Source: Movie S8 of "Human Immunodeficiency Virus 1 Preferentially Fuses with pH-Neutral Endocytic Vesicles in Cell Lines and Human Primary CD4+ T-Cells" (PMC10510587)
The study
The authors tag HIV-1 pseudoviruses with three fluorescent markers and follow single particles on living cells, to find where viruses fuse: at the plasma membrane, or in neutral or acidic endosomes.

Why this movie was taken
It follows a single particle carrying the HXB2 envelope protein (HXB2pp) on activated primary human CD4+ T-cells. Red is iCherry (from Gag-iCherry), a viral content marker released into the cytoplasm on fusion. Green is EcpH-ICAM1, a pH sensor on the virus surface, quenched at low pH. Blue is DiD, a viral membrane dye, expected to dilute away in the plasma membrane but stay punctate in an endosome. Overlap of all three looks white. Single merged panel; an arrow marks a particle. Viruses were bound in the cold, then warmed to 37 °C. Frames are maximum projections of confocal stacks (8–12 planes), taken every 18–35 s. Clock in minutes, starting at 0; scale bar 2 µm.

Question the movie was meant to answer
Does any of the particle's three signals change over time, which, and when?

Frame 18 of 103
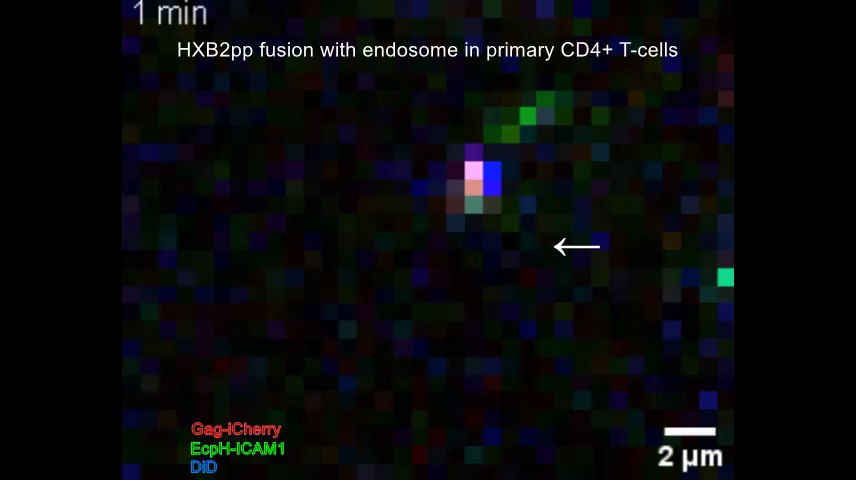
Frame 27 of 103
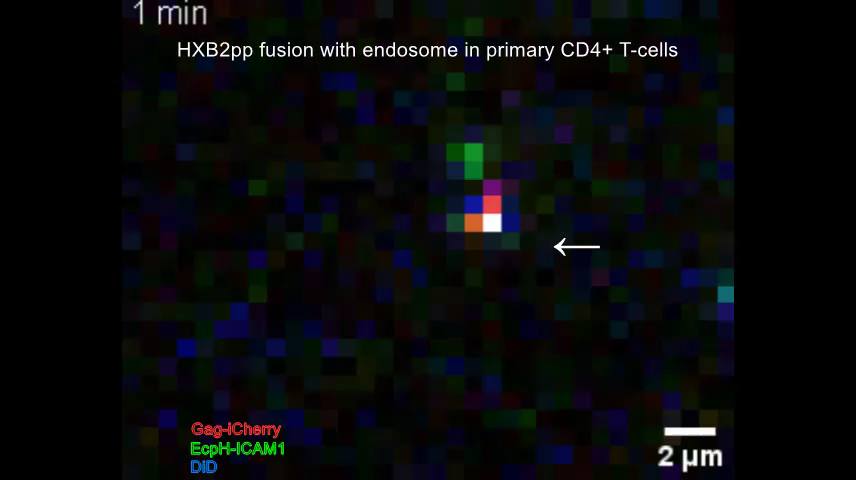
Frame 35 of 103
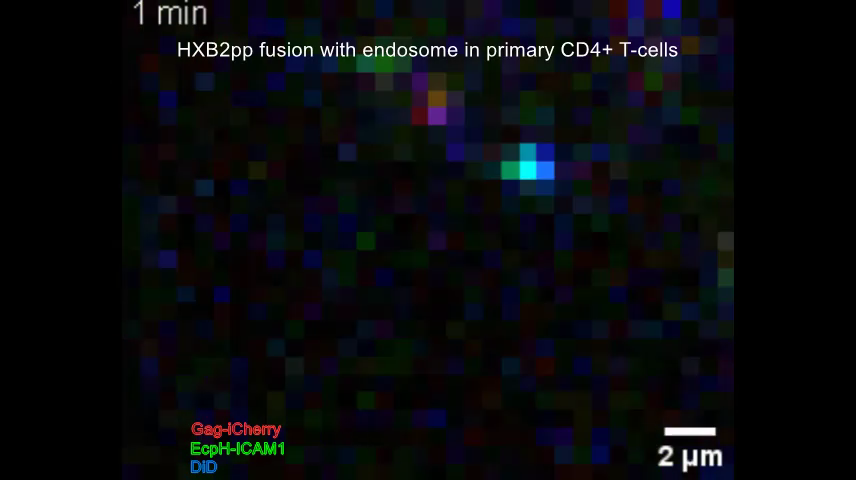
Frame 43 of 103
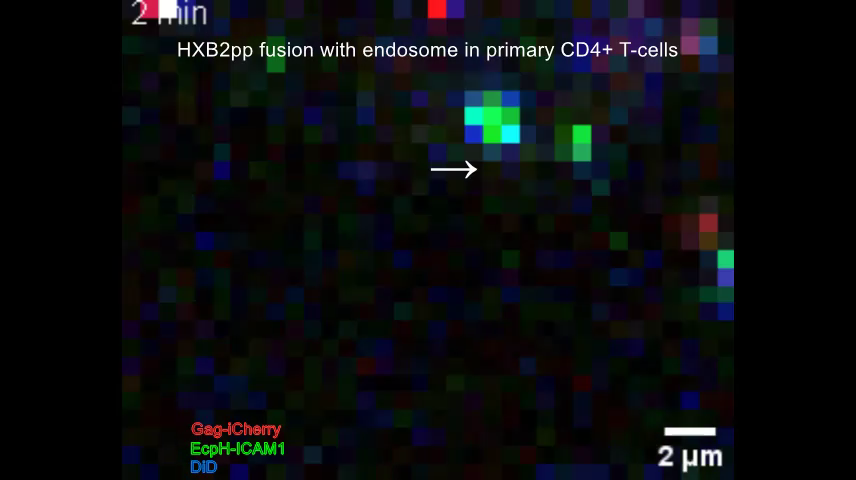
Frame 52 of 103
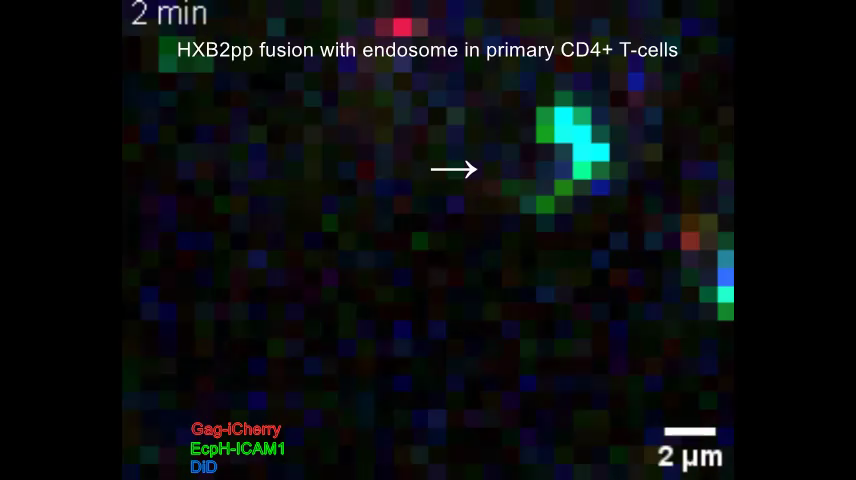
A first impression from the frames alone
The pairing seen before the loss reappears around the iCherry-positive spot, so the apparent loss may be two particles separating. Frames: up to frame 32 the virus has an EcpH-ICAM1-only companion about 2.5 µm away. At frame 35 an iCherry/DiD spot, dimmer than before, has EcpH-ICAM1-only material about 2.5-3 µm away on roughly the same side. The iCherry-free EcpH-ICAM1/DiD spot is a separate object about 4 µm from it. Inference: the original virus may have kept its iCherry and moved with its companion, while an iCherry-poor particle came into view or separated from it. The alternative is that a closer particle (about 2.5 µm from the last position) truly lost its content and the dim spot is a second virus. Steps of 2-5 µm per reading make linking ambiguous. The single-event reading depends on this point.

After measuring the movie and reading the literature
Virus marker loss: fusion or mistaken particle swap?
When one tracked HIV particle seems to release its red contents, a second, fainter red particle with a green neighbour appears nearby; its distance and brightness suggest a newcomer more than the original virus, but the flattened movie cannot settle which is which.

The question is whether the white virus in this movie released its contents, or whether two particles were confused. What would decide it, unprojected stacks with separate channels and a wider crop, is not available. Everything about identity below is inferred from one event.

What is seen agrees with the reader. The file holds 12 real readings. In 5 of 5 readings before the loss the virus has an EcpH-only companion 2.1–3.9 µm away. At frame 35 there is a dim iCherry/DiD spot with EcpH-only material 3.0 µm from it, and an iCherry-free cyan spot 4.5 µm away. The dim spot is far above background and also appears, unmarked, in the authors' Figure 6A.

The inference of two separating particles is weaker. Cyan lies 2.9 µm from the virus's last position, within the earlier steps; dim lies 5.0 µm away. This favours cyan about 8–18 to 1, or as little as 2.6 to 1 with position error. Cyan's EcpH and DiD are within the virus's earlier range, while the dim spot is below its lowest reading in all three channels. Haze and new spots enter from above at the same time, and the later iCherry spot lies in that haze while cyan does not follow.

The pairing is seen with an iCherry spot in 1 of 7 readings from the loss onward. At frame 43 an EcpH-only spot lies 3.7 µm from cyan instead, and cyan's EcpH about doubles at frames 43–52. The authors' trace shows that rise, although their legend calls EcpH unchanged. Merging of the companion with cyan would explain it but is untested.

Several measurements go against my reading. Such pairings are rare elsewhere: 0 of 53 detections in S10 and 2 of 306 in S9. The dim pair is displaced from the old pair by similar shifts. Another iCherry particle in S10 made steps of 6.0 and 6.7 µm, though the tracked S10 virus made none of 5 µm or more in 25. The virus has two lobes at frame 10, which could be two particles or motion during the stack.

The paper projects stacks before tracking and judges loss visually; I found no discussion of nearby particles. The movie clock reads 1 min where the legend says 2.91 min, and the figure's '00m:00s' panel matches the third reading.

I judge content loss with a passing second particle about 68% likely, and swap or separation about 25%. The caveat is fair for this one example and says nothing about the others.

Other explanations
(A) Two particles separate, or the tracker swaps particles: dim is the original virus, cyan an iCherry-free particle. About 25%. For: pair geometry and shared shift at t5; low chance-pairing rate; two lobes at t1, 1.6 µm apart, both with iCherry and DiD; L-shaped iCherry at t4. Against: distance; iCherry and DiD about halved; pairing lasts 1 of 7 readings. If the pair split, cyan plus dim DiD (1986) exceeds every earlier virus reading (1063–1879), though clipping weakens this. If cyan entered from above the crop, it moved more than 6 µm in one interval. The t1 lobes may be motion during the stack.

(B) An unresolved doublet of which one particle fused and one left. About 5%. Fits the t1 lobes; the summed DiD does not help it.

(C) Compression, repeated-frame or bleed-through artefact. Below 2%. It is a new acquisition, well above background in red and blue, and Figure 6A shows it too.

(D) Bleaching. Below 1%. The loss is abrupt while other iCherry spots stay bright.

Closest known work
PMC10510587 (opened, source; nearest): same event, reported as fusion with a pH-neutral vesicle. The second particle is visible in Figure 6A but not discussed. Left as new: only the question of which particle is which in this one event.

PMC2762461 (passages opened): 28 colour-separation events in more than 20,000 single-particle tracks, none with a fusion-impaired Env in more than 11,000, so it controls for false separation. In 13 of the 28, mobility stopped observation. Different Env (eMLV) and labels.

PMC3297528 (passages opened): content loss with DiD retained read as endosomal fusion; cell movement noted as a source of displacement. No particle-swap case in the passages read.

PMC4749635 (opened by keyword only, no match): content marker plus extraviral pH sensor on HIV.

PMC3739801, PMC6409670 and PMC11775682: search abstracts only, not opened. No paper found in five searches describes this two-particle reading.

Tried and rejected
Haze registration to decide which candidate moved with the cell: from t4 to t5 the haze centroid moved 2 px right and 2 px up, like cyan, but haze entering from above biases it, so it is used only weakly. Chance-pairing controls in S10 (0 of 53) and S9 (2 of 306) went against my preferred reading; EcpH-only detections may be scarcer there and thresholds were not tuned per movie. Intensity conservation to test a split: limited by clipping in the merged display. Step-length test in S10 went both ways.

